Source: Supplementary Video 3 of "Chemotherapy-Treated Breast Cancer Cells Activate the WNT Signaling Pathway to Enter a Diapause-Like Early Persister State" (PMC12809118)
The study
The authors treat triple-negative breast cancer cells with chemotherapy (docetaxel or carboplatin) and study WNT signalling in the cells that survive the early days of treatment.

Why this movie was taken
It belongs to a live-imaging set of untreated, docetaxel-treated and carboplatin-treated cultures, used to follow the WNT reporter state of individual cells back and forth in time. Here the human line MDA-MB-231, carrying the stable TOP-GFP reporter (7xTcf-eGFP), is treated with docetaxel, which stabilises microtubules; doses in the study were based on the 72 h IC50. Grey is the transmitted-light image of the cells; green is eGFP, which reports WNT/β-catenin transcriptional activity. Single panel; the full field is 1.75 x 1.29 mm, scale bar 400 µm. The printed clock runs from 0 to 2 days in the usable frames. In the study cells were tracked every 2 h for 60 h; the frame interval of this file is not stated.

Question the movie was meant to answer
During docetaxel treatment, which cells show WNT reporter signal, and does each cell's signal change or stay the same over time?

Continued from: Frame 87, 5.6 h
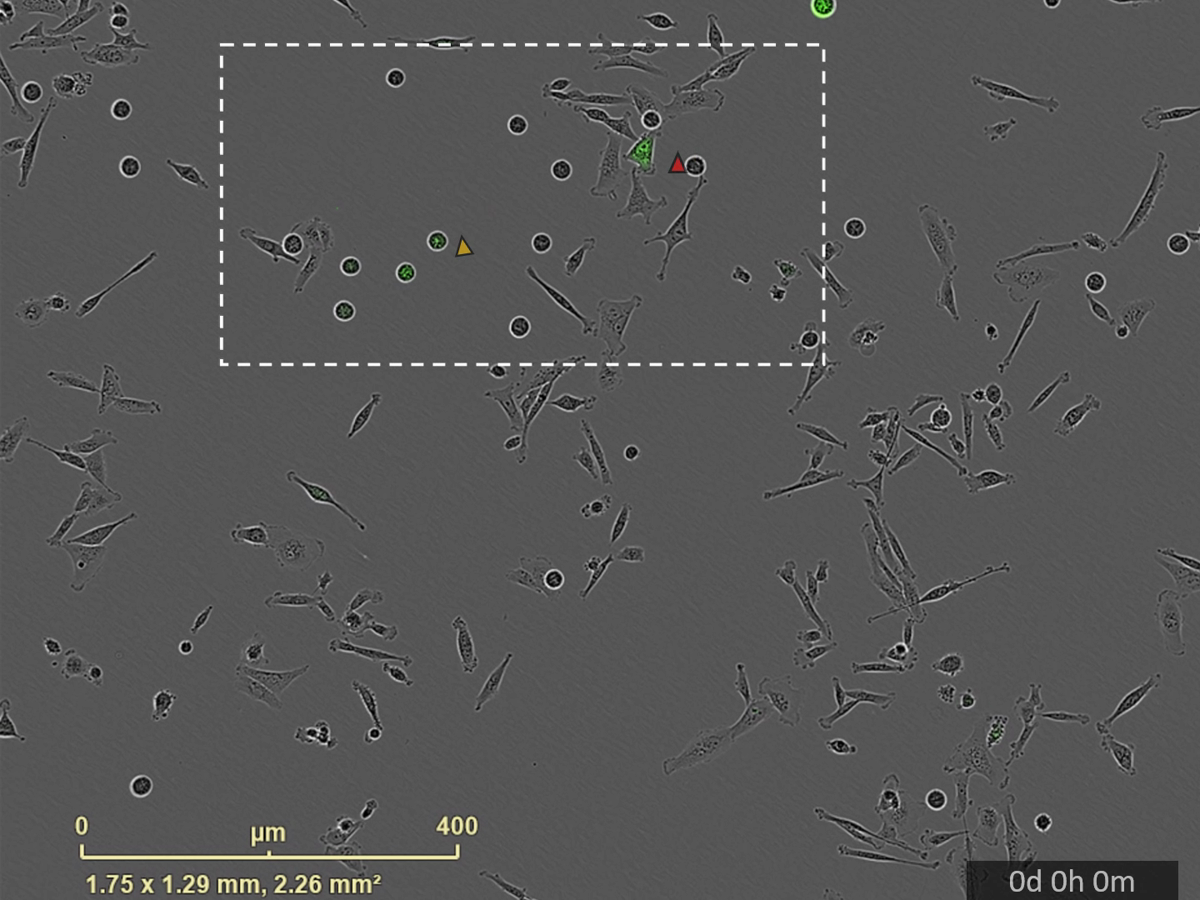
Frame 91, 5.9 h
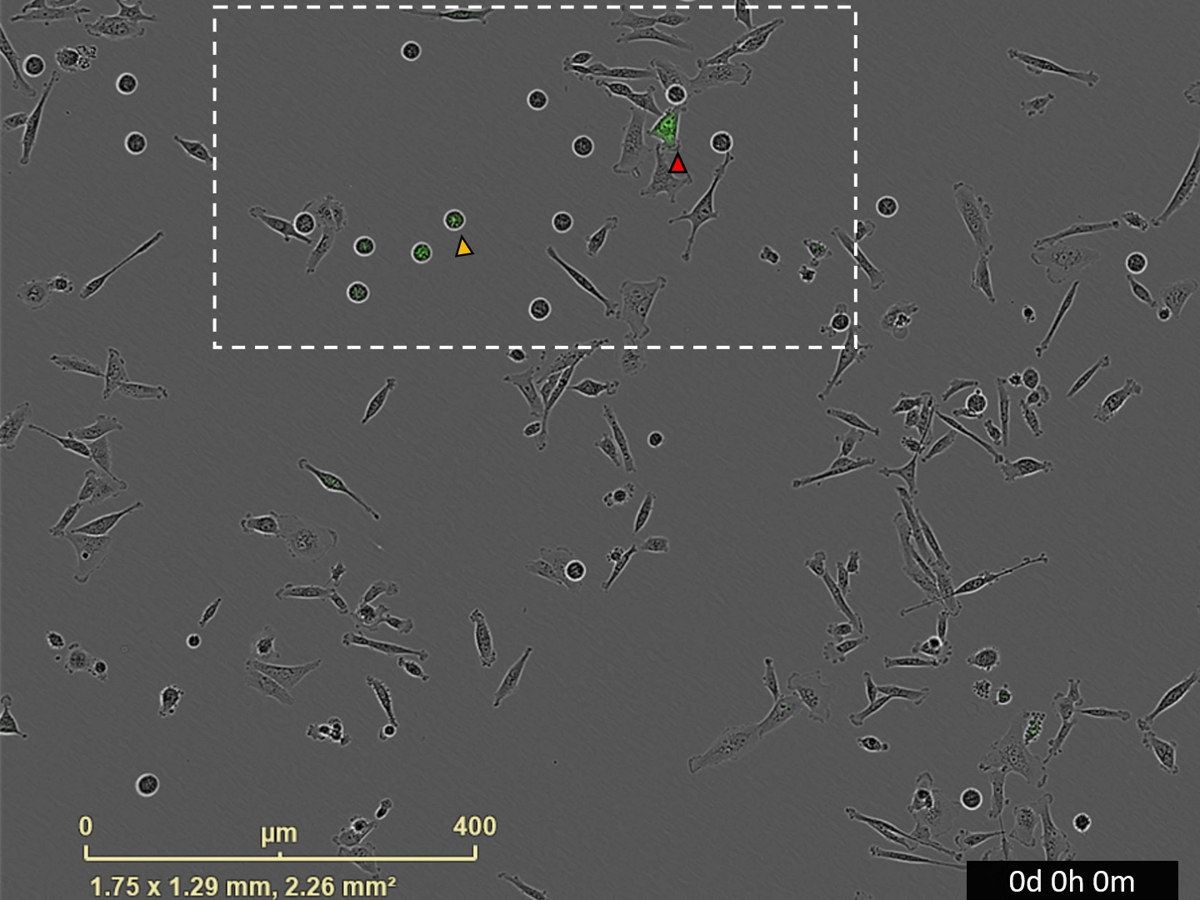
The cells are still in their starting state. The clock reads 0d 0h 0m, the scale bar is still lengthening, and no cell has crawled relative to its neighbours, divided, spread or changed its eGFP beyond flicker. Nothing here bears on docetaxel or on the stability of WNT activity.

The likely subjects are clearer. As magnification shifts the cells past the fixed arrowheads, the reporter-negative round cell moves away from the first, whose tip now points at the WNT-active spread cell, although its body overlies a negative flat neighbour. The second is closing on the uppermost positive round cell, with another positive round cell still nearby. This supports the spread-and-round pair I proposed, though not yet firmly.

The brightest round cell has left the view. Any fate followed here will therefore miss the strongest reporter signal in the starting culture and cannot show whether the most WNT-active cell survives.

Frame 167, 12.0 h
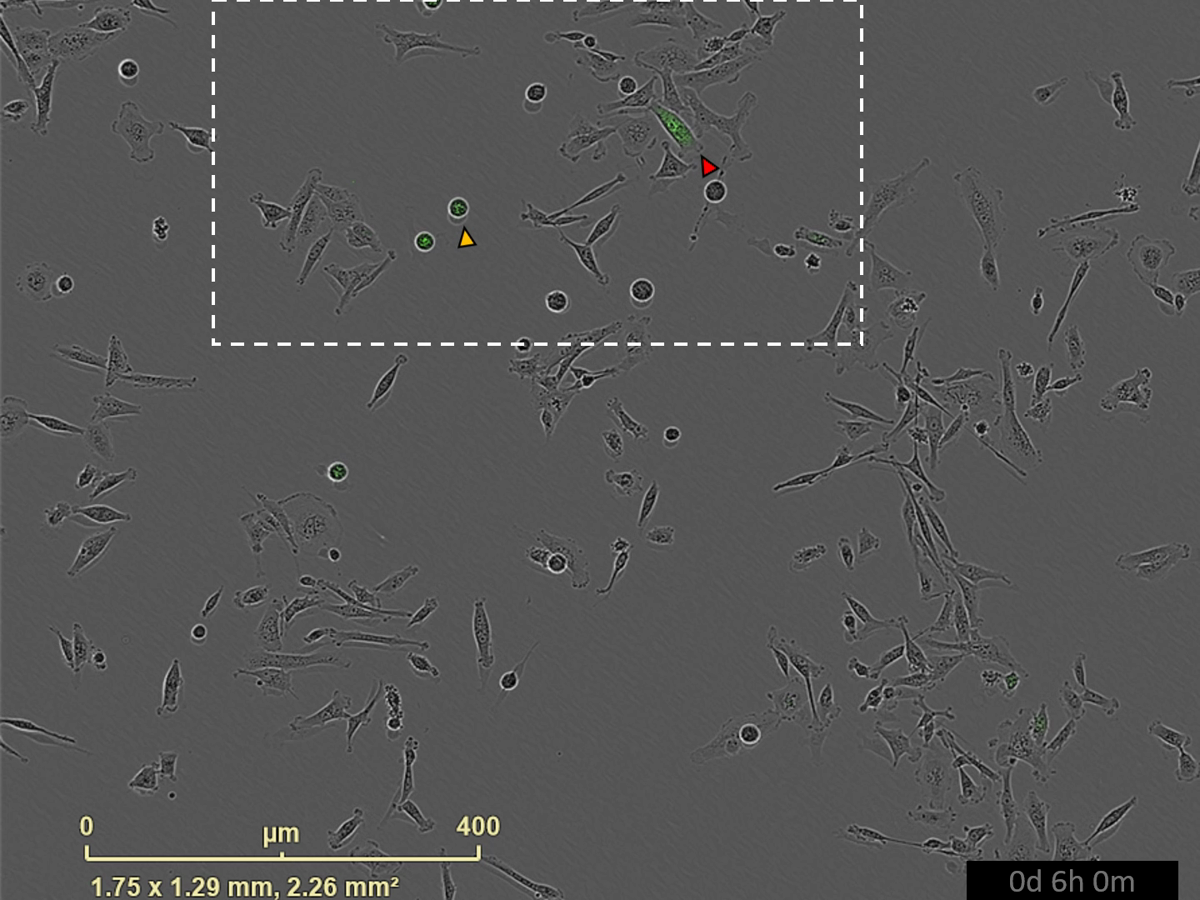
The culture is now moving, sampled every 2 h up to 6 h by the printed clock, and established WNT activity persists while many cells start to divide abnormally. The marked spread cell elongates into a spindle and keeps its total eGFP within about 10%; its neighbours gain none that is detectable. The two brighter positive round cells stay round and lit at every time point, which fits checkpoint arrest by docetaxel, though failed attachment remains possible. The two dimmer ones leave rounding: one is lobed and weakly lit at 4 h and has become two spread cells by 6 h, and the other flattens by 6 h with only a trace. Both fade as they thin, so loss of WNT activity need not be the cause. The faint spindle below the box rounds by 2 h and stays round; its brighter eGFP may simply reflect thickening.

Several reporter-negative round cells become clusters of two to five lobes and are replaced in place by two or three spread cells within 2–4 h. This is probably division, often multipolar, as low docetaxel doses cause in this line (PMC10602348), so blebbing alone was weak evidence of death. Another negative cell rounds by 6 h, leaving a thin retraction fibre. The weakly positive shrunken cell elongates with its signal, so I was probably wrong to call it dying.

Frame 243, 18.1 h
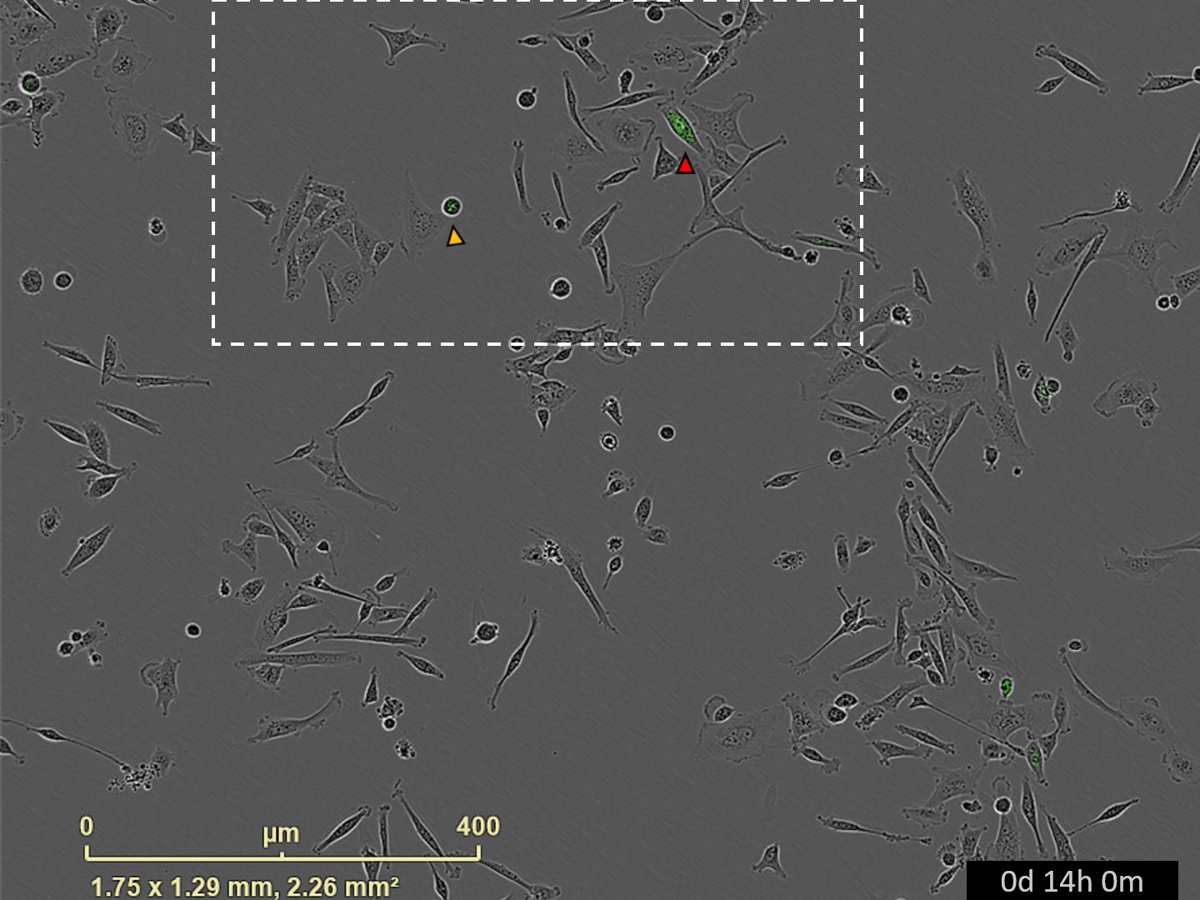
Between 6 and 14 h on the printed clock, the rounded cells take divergent paths. The marked round WNT-active cell stays round with almost constant total eGFP, as expected of an arrested cell that transcribes little (mitotic cells can pause for tens of hours this way, PMC13187299), though poor attachment remains possible. Its positive neighbour spreads by 8 h without visibly dividing, and its eGFP sinks toward the detection limit by 14 h.

The lower, formerly faint cell leaves rounding as three bodies at 8 h, and by 12–14 h a large branched cell, a small one against it and a slender one lie in its place. This is probably a multipolar division of a WNT-active cell. All three are below detection; sharing and thinning of eGFP could explain that without loss of WNT activity.

The marked spindle-shaped cell keeps strong eGFP, and its neighbours stay negative, so persistence holds for this cell.

Among reporter-negative cells, one round cell blebs at 10 h and spreads into a single large cell, suggesting slippage. Another rounds by 10 h and two spindles occupy its place by 14 h, probably a completed division. A third leaves fragments, probably by dying.

Near the dense group of spindles, two weak positives from the starting culture brighten: a once-blebbed cell, now spread, and a small shrunken body, where autofluorescence may contribute.

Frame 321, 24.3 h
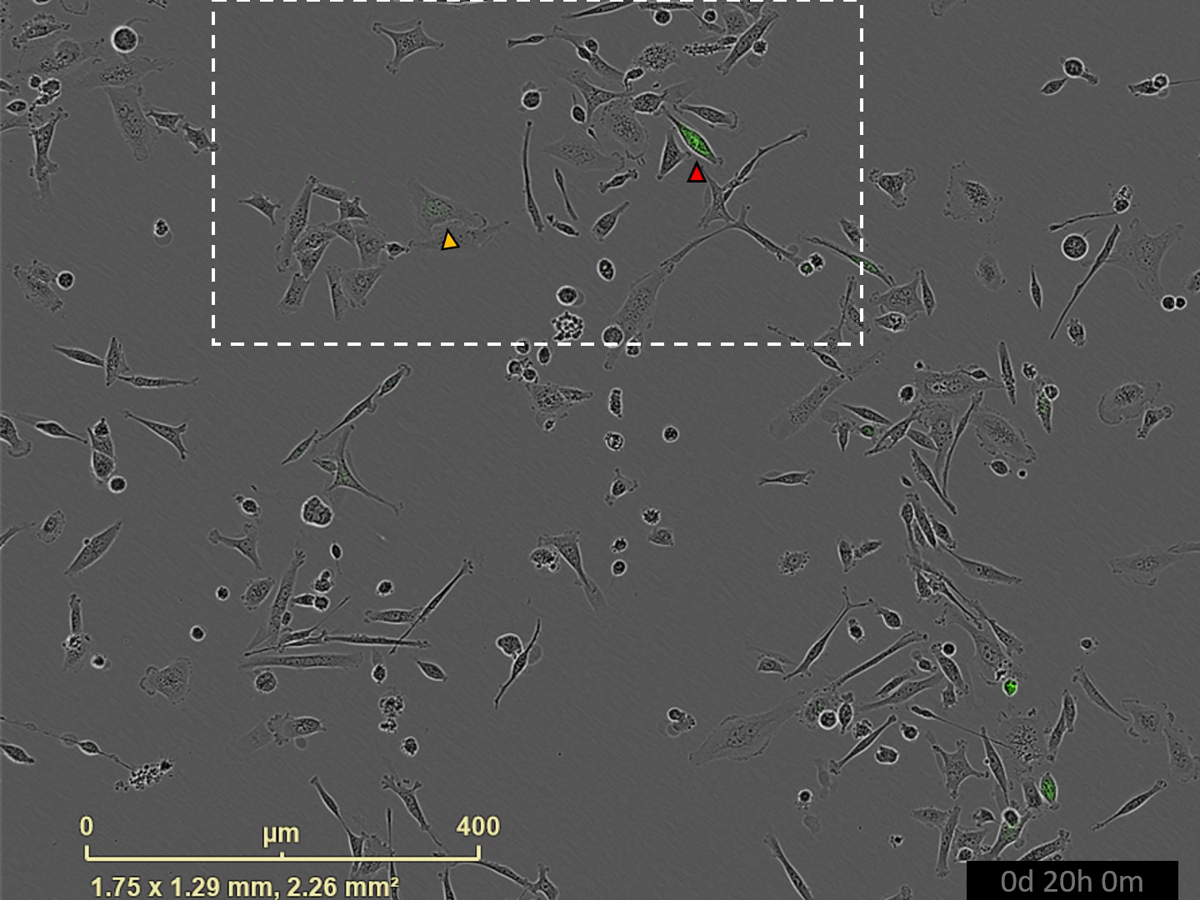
The marked round WNT-active cell ends its long rounded phase between 14 and 16 h on the printed clock, flattening beside a spread neighbour without visibly dividing. After at least 14 h round, this fits docetaxel arrest followed by slippage, though late attachment is still possible. Its eGFP drops to about a quarter by 16 h and below detection by 18 h. The signal left in the pair belongs to the neighbour, the positive round cell that flattened by 8 h, and it more than doubles from 16 to 20 h while that cell stays flat. Thinning can push a weak cell below the display threshold, so the first cell's fade does not prove shutdown, but rounding cannot explain the neighbour's recovery.

The marked spindle stays bright and crawls only slightly, and no neighbour turns positive. Beside the dense spindle group, the spread cell that was positive from the start becomes more compact and brighter, and a flat cell under a round one shows a trace by 20 h. Below the box, the branched product of the three-way division and the small cell against it regain faint eGFP. Both come from a WNT-active cell, so this is recovery, not induction. One of the two spindles from the nearby negative division also becomes faintly positive, while its sister does not.

Reporter-negative cells round near the lower box edge, and a strongly blebbing one appears there by 20 h; it may be dying or leaving mitosis.

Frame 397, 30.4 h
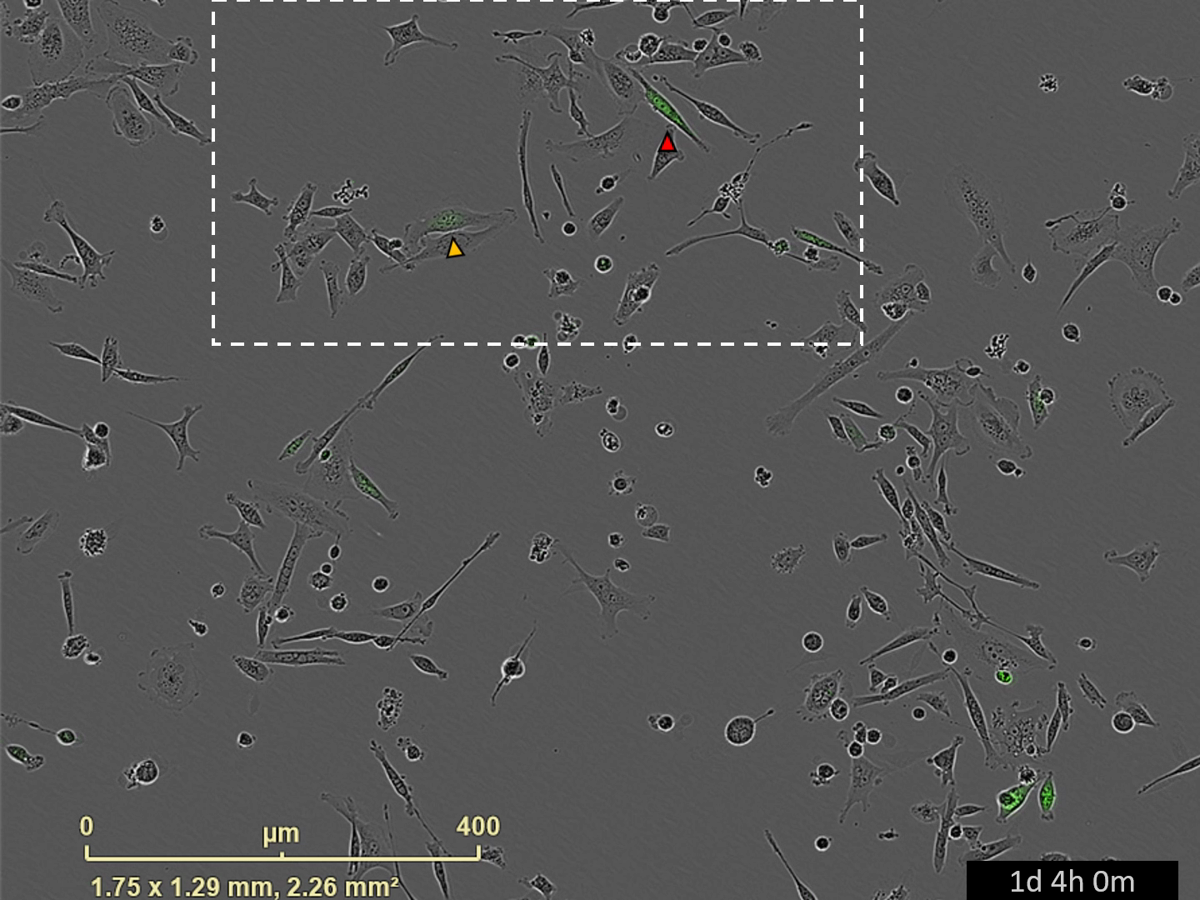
Reporter output is rising in cells that were faint or near the detection limit, while many reporter-negative cells round, bleb or fragment. Between 20 and 28 h on the printed clock, all three products of the lower cell's division become positive: the branched cell, the slender one and the small one, which rounds by 24 h. Because they descend from a WNT-active cell, this is a state regained after division. A slender cell nearby strengthens while its sister stays negative, and their parent was at most a trace, so this is closer to a gain from off. The thin spindle at the box's edge, weakly positive since the start, gains clear eGFP. Most of these cells are adherent, so rounding cannot be the main cause; they probably amplify WNT output or accumulate reporter. Near the dense spindle group, a cell with only a trace at 20 h becomes bright beside an existing positive.

The marked spindle briefly broadens at 24 h, then lengthens, and stays bright beside negative neighbours. In the other marked pair, the upper cell's eGFP rises about threefold while it stays flat, back to the total it had when round; the lower cell stays at or below detection.

The strongly blebbing cell gives way to a spread cell by 22 h, then a shrunken body by 26 h, probably death soon after mitotic slippage. Its weak late signal may be autofluorescence.

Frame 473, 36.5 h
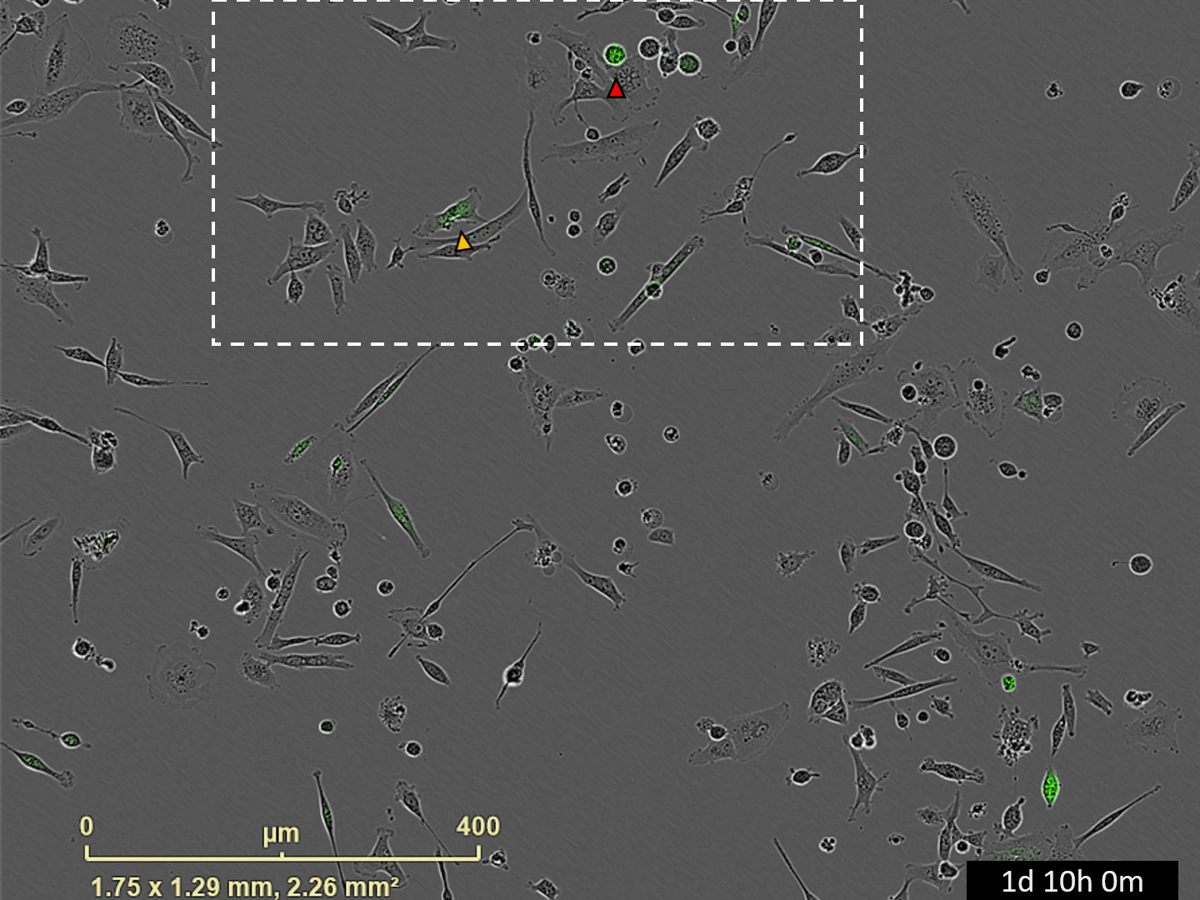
WNT-active cells are now passing through rounding and keeping their eGFP, so docetaxel reaches them at mitosis too. The marked spindle-shaped cell contracts by 30 h on the printed clock, and is round and bright at 32 and 34 h, probably in mitosis; its total eGFP barely changes, so the brighter look is thickening. The upper cell of the other marked pair contracts, is round at 32 h, then spreads again as a lobed body by 34 h. Its total eGFP at 32 h is more than twice that at 28 h and well above the value it had as a round cell at the start, so this is real accumulation. It was round until 6–8 h, so it probably left one mitosis and has now entered another. The lower cell of the pair, dark since 18 h, shows a trace again.

Near the dense spindle group, a bright cell rounds at 30 h, and a faint, flat positive cell lies beside its place by 32 h. If this is the same cell, its fade fits thinning better than loss of WNT activity. The nearby bright spindle, positive from the start, stays lit.

Reporter-negative cells also round and respread, so this behaviour is not specific to WNT-active cells. Faint eGFP newly visible in adherent spindles supports rising output, but a round neighbour's trace may reflect thickening.

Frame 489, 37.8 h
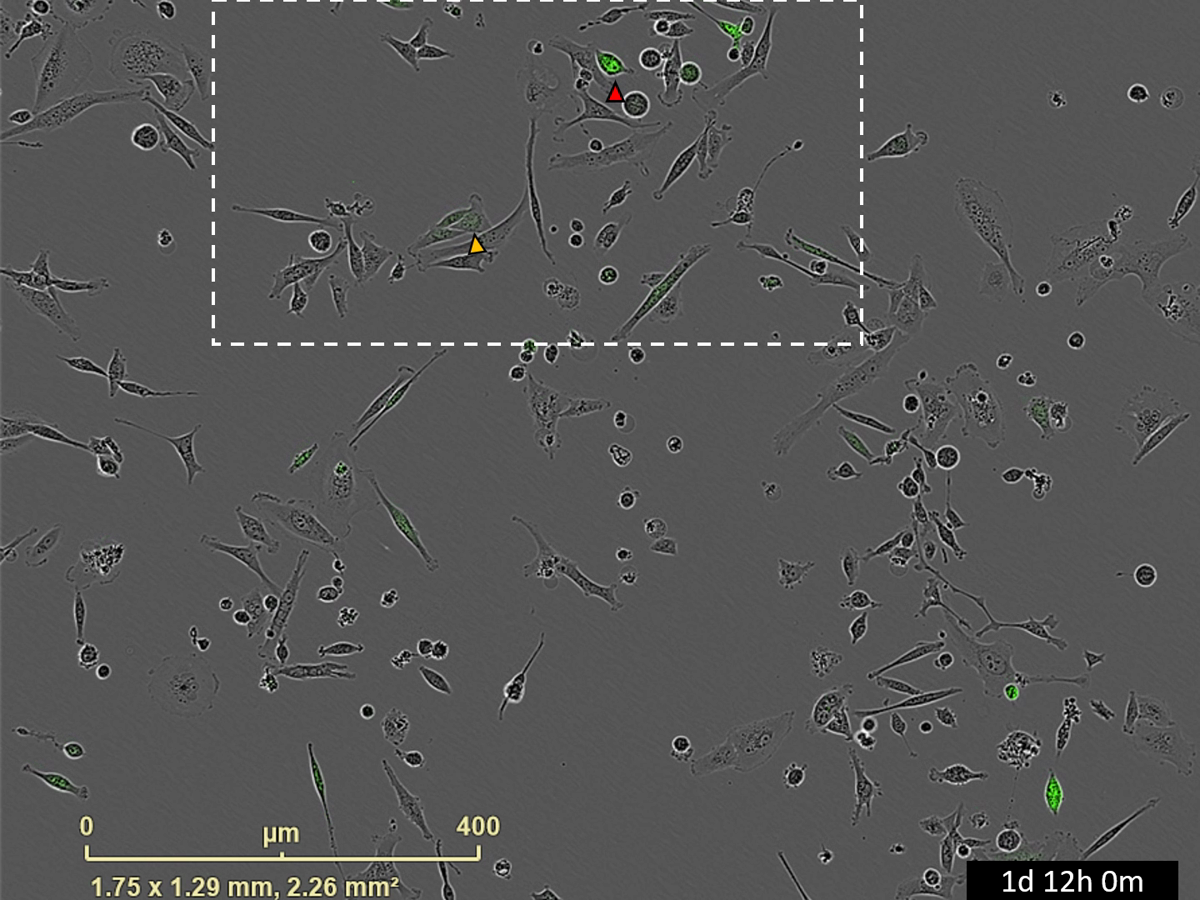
The marked spindle-shaped WNT-active cell is leaving its rounded phase with its reporter state intact. It was round at 34 h on the printed clock and is a single bright oval, beginning to elongate, at 36 h. It has no obvious sister and has lost none of its total eGFP, so this fits slippage from a docetaxel-disturbed mitosis, though a daughter hidden among nearby cells is possible. A reporter-negative cell beside it has newly become large and round, so entry into rounding continues regardless of WNT state.

The other marked cell takes a different exit. As it flattens it resolves into three touching bodies, all carrying eGFP, which suggests a multipolar division that passes the reporter to every product, though these may still be joined. Each is dimmer than the parent, as expected when eGFP is shared and thinned.

Near the upper box edge, a faintly positive cell becomes clearly brighter as it grows more compact, so rising output and thickening cannot be separated. The bright spindle near the dense group stays lit, while a reporter-negative cell just above it turns beaded and blebbed, probably dying. Other negative cells also round or bleb, but these few fates cannot show that WNT activity protects.

